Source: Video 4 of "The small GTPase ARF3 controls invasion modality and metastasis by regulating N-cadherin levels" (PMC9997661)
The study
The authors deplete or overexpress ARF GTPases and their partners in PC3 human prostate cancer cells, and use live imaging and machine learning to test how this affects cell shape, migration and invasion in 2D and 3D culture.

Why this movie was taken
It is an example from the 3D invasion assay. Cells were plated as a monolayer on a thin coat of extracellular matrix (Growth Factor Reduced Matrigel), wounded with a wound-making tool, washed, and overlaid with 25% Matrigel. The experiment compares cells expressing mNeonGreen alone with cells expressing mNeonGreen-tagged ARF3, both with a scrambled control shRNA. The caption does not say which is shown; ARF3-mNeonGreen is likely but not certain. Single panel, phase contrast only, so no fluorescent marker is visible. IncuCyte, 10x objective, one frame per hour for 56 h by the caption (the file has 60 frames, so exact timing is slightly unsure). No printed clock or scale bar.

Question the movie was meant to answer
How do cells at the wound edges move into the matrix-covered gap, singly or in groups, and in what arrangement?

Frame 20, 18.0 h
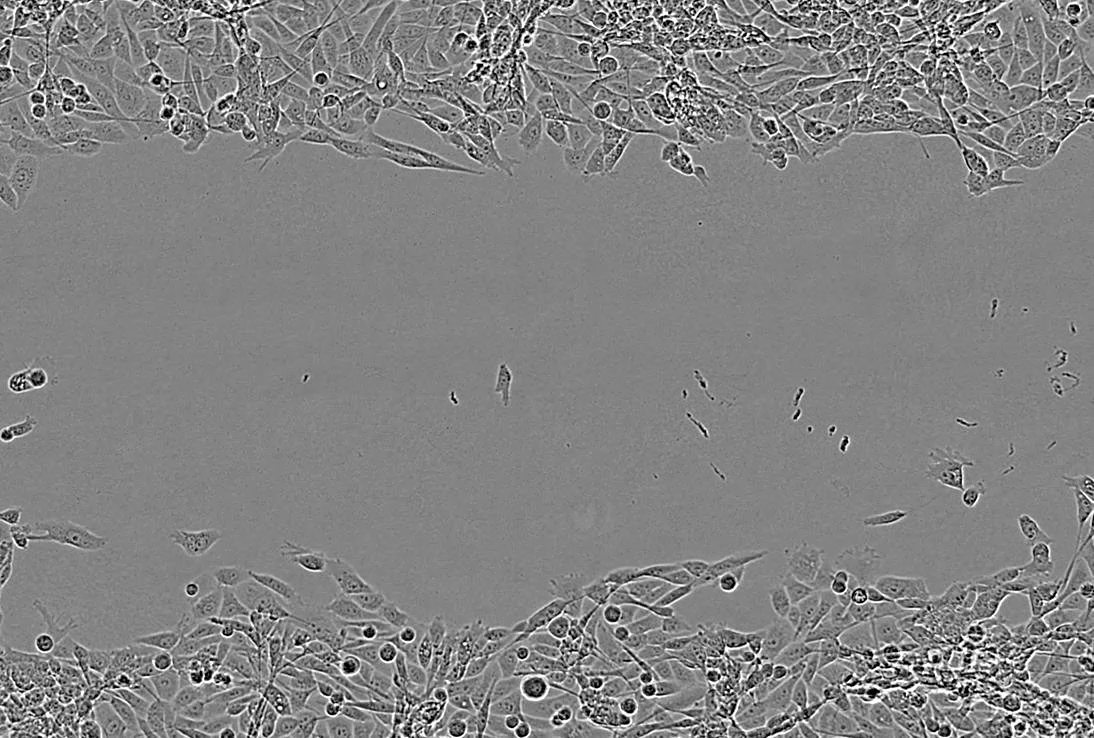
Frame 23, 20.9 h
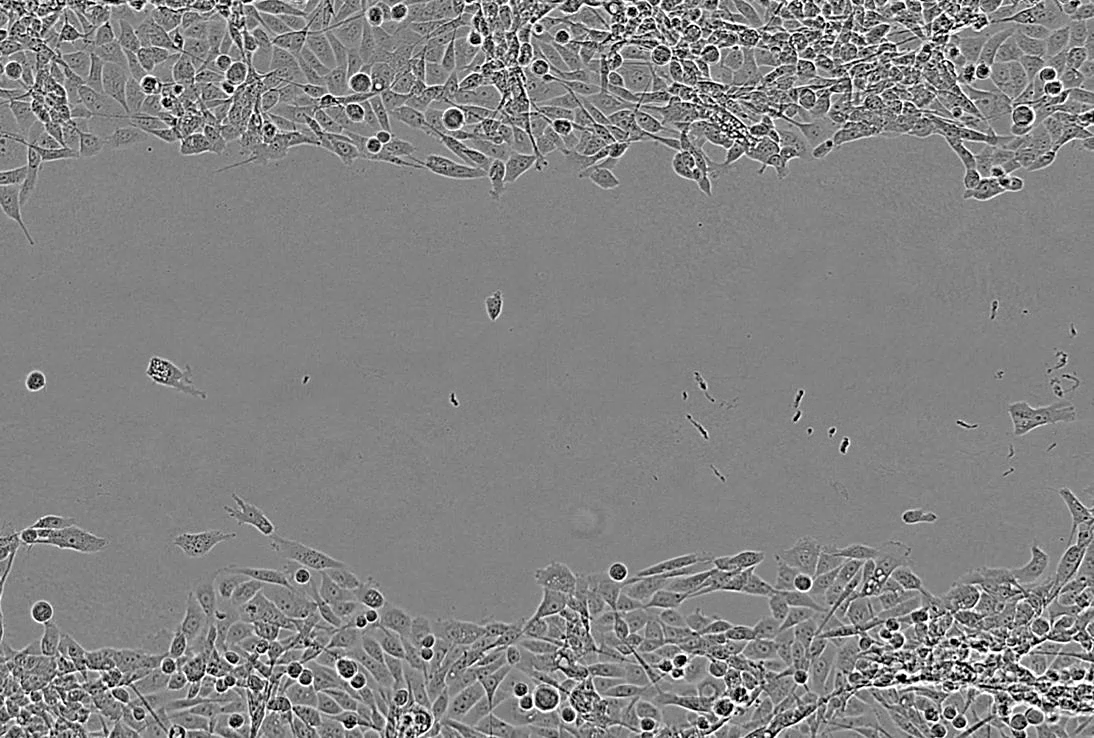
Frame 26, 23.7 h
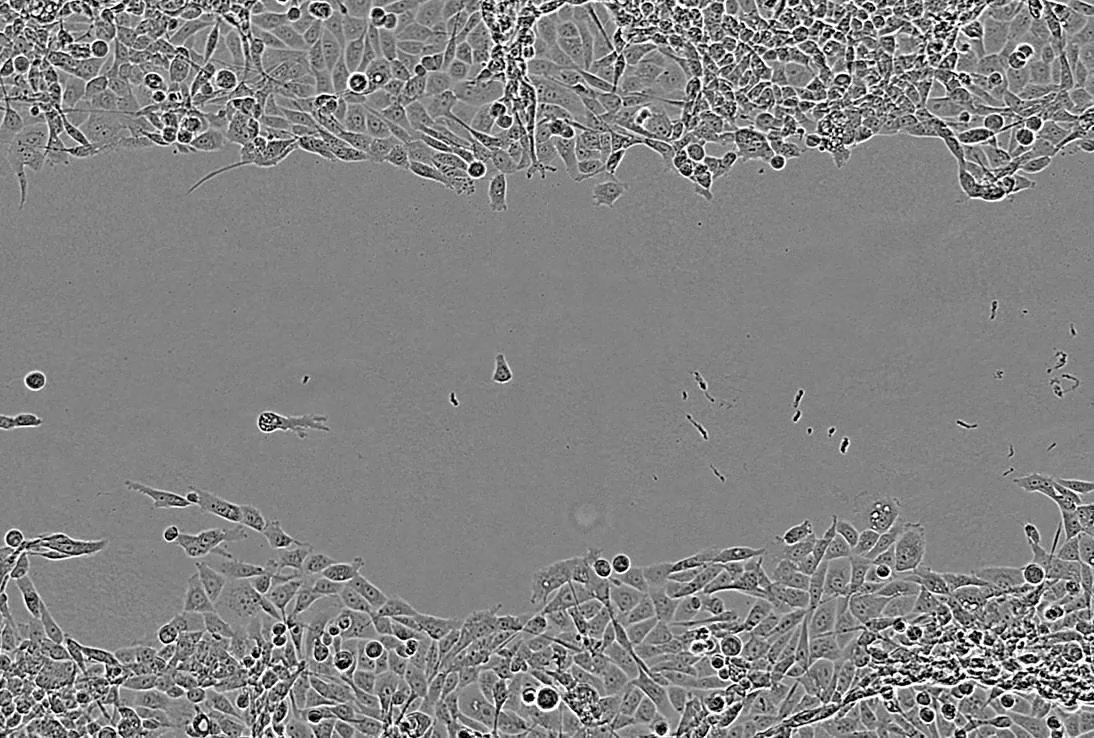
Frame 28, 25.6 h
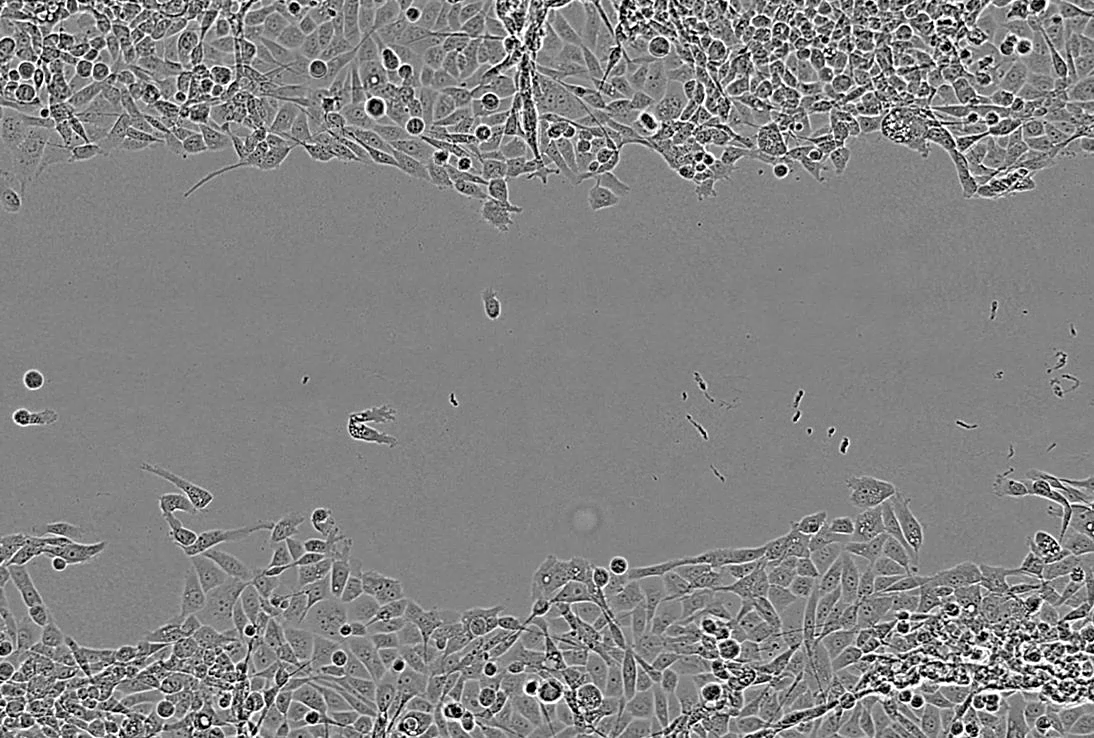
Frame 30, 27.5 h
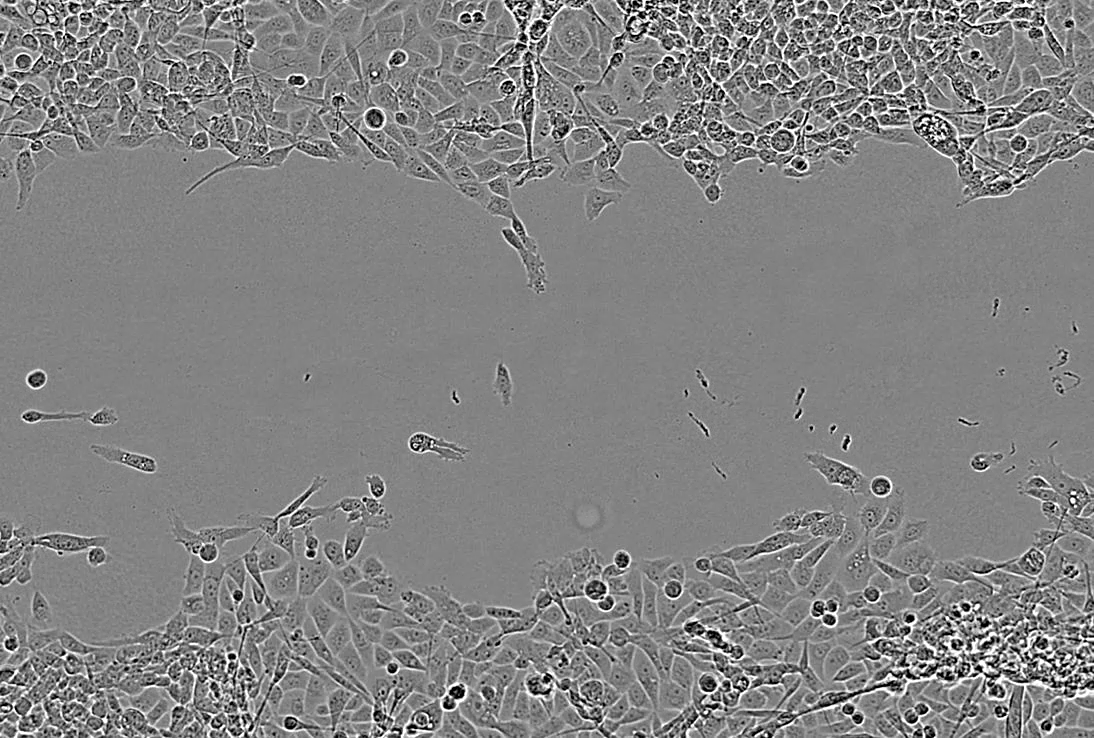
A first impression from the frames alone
A lone cell shuttles back and forth across the gap in a narrow lane, with a roughly 5 h rhythm. From about 14 to 28 h the wanderer hardly changes position along the gap but repeatedly moves toward one sheet and then the other. It is nearest the upper front at about 15.2, 20.9 and 25.6 h, with returns at about 18-19 and 23.7 h, then moves toward the lower sheet until it meets the vacuole-rich cell near 29 h. The notes record each reversal separately and call one probably independent; together they look like an oscillation. Each trip covers only one or two cell lengths, and no neighbour contact is visible during the earlier reversals. Periodic polarity switching is known for cells confined to narrow tracks. Here, as a guess, the cell may be shuttling in a self-made tunnel or groove in the gel, or running an internal polarity clock. Only about two cycles are visible and some hourly frames are missing from the sheets, so regularity is not established.

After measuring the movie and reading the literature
A lone cell shuttles in one narrow lane
A single prostate cancer cell, touching no neighbour, went up and down one invisible straight lane in gel-covered ground about every 5 hours for roughly half a day, then left the lane and met another cell; why it kept to the lane is not known.

What could not be shown comes first. No mark is visible in the lane before or after the cell used it, in a measurement that clearly sees a trail in another movie, and the file offers no matrix label or faster imaging. The cause is untested, and the behaviour rests on one cell.

The behaviour itself is real. The cell is the daughter of a division near 5 h. It travels left for about six hours, turns sharply, and from frame 16 to 31 moves along one line with a lateral scatter of 2 pixels, for a cell about 20 pixels wide. It turns five times, at frames 17.2, 20.5, 22.9, 25.3 and 28.0, covering 70-80 pixels each way, so a cycle takes about 5 h. Drift, swapped cells and repeated frames do not explain it. The last descent is an exit, not a third cycle: the cell passes its old limit and meets the vacuolated cell.

How unusual is it? Free random walks never matched it, but that comparison is generous: 16 of 21 moving tracks in the two 3D movies run straight for long stretches. Repeated reversal on one line is rare: 1 of 26 moving tracks, after setting aside one linking error. With only two cycles and a cell picked afterwards, the rhythm is borderline.

No cell was in contact at any of the five turns; the nearest was 87-170 pixels away at four and 55 at the last. Turning at nearly the same places fits a cell that prefers ground it has crossed. In the chain-invasion movie cells work one line for about 60 frames and, on leaving, uncover two fine lines and beads that cells re-enter, so lasting trails do occur here. Against a simple footprint rule, the cell ignored its own entry path and its range hardly grew. A stable axis with an internal clock, or a hidden feature in the coat, remains possible.

The source paper passages and every figure whose legend shows this assay (3, 4, 5, 7) score wound density and individual, sheet or chain invasion, not single-cell paths. The nearest known work I opened has epithelial and Caco2 cells oscillating on printed lines between the edges of their own footprint. What is left as new is one cell doing so where nobody printed a line. Imaging labelled Matrigel and laminin every 5-10 minutes, and plating fresh cells on vacated lanes, would decide it.

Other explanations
1. Pre-existing feature of the coat (fibre, crack, ridge): about 20%. For: straight from the first hour, fixed ends. Against: nothing visible in frames 1-13; the wound tool's path runs along the gap, nearly at right angles (inference).
2. Stable cell axis with an internal polarity clock: about 20%. For: fairly even half-cycles; straight movement is common in these 3D movies, so cells may simply keep their axis. Against: returning within 2 px over five legs needs an unusually stable axis; published nucleus-free fragments in matrix reverse every 36 min, far faster. Two cycles cannot separate a clock from bouncing off fixed ends.
3. Chance reversals along a straight axis: about 10%. Free wandering in 2D is excluded, but after correcting for about 26 tracks the regularity is borderline.
4. Neighbour signals or the approaching upper chain: unlikely for the first four turns (87-170 px gaps); possible for the last turn and the exit, when the chain tip is 51-55 px away.
5. Drift, identity swap, repeated frames: excluded.

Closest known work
NEAREST, opened by keyword passages: PMC8257581, d'Alessandro 2021. Isolated MDCK and Caco2 cells on printed fibronectin lines oscillate regularly, bouncing at the edges of ground already visited, because of long-lived footprints containing fibronectin and laminin. SAME: lone cell, reversals at the ends of visited ground, amplitude above a cell length, a cancer line included. DIFFERENT: there the line is printed, amplitude slowly grows and footprints were tested by conditioning; here the ground is unpatterned and Matrigel-coated, and the cause is untested. LEFT AS NEW: one PC3 cell doing this without a printed line.
PMC9395190, opened by keyword passages, Godeau 2022: some cells in cell-derived matrix move back and forth around a fixed position; nucleus-free fragments reverse every ~36 min. SAME: back-and-forth in soft matrix. DIFFERENT: shorter period, fibrous matrix.
PMC5695906 (abstract only): fly hemocytes lay laminin streaks to migrate. SAME: self-laid track. DIFFERENT: no shuttling.
PMC5436877 (abstract only): model coupling polarity signalling to adhesion.

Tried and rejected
First automatic tracking locked on debris; discarded. A groove along the V4 lane: none seen, V5 as positive control. The 2D random-walk null was kept only against free wandering, since a check shows straight tracks are common. Other shuttler candidates: V4 track 0 is an interacting cluster; V4 track 17 has lateral SD 15 px and may be mislinked; V5 track 20 alternates between two cells, though both stay on the lane; V5 track 12 is a real reversing spindle cell at the image edge, partly out of view, touching others; V5 track 4 is a multi-cell group whose centre moves about 40 px. V5 tracks 13, 16, 22 and 26 and V3 track 2 turn at least once but were not inspected. Later cells in the V4 lane region could not be called reuse because the upper chain was already spreading there.

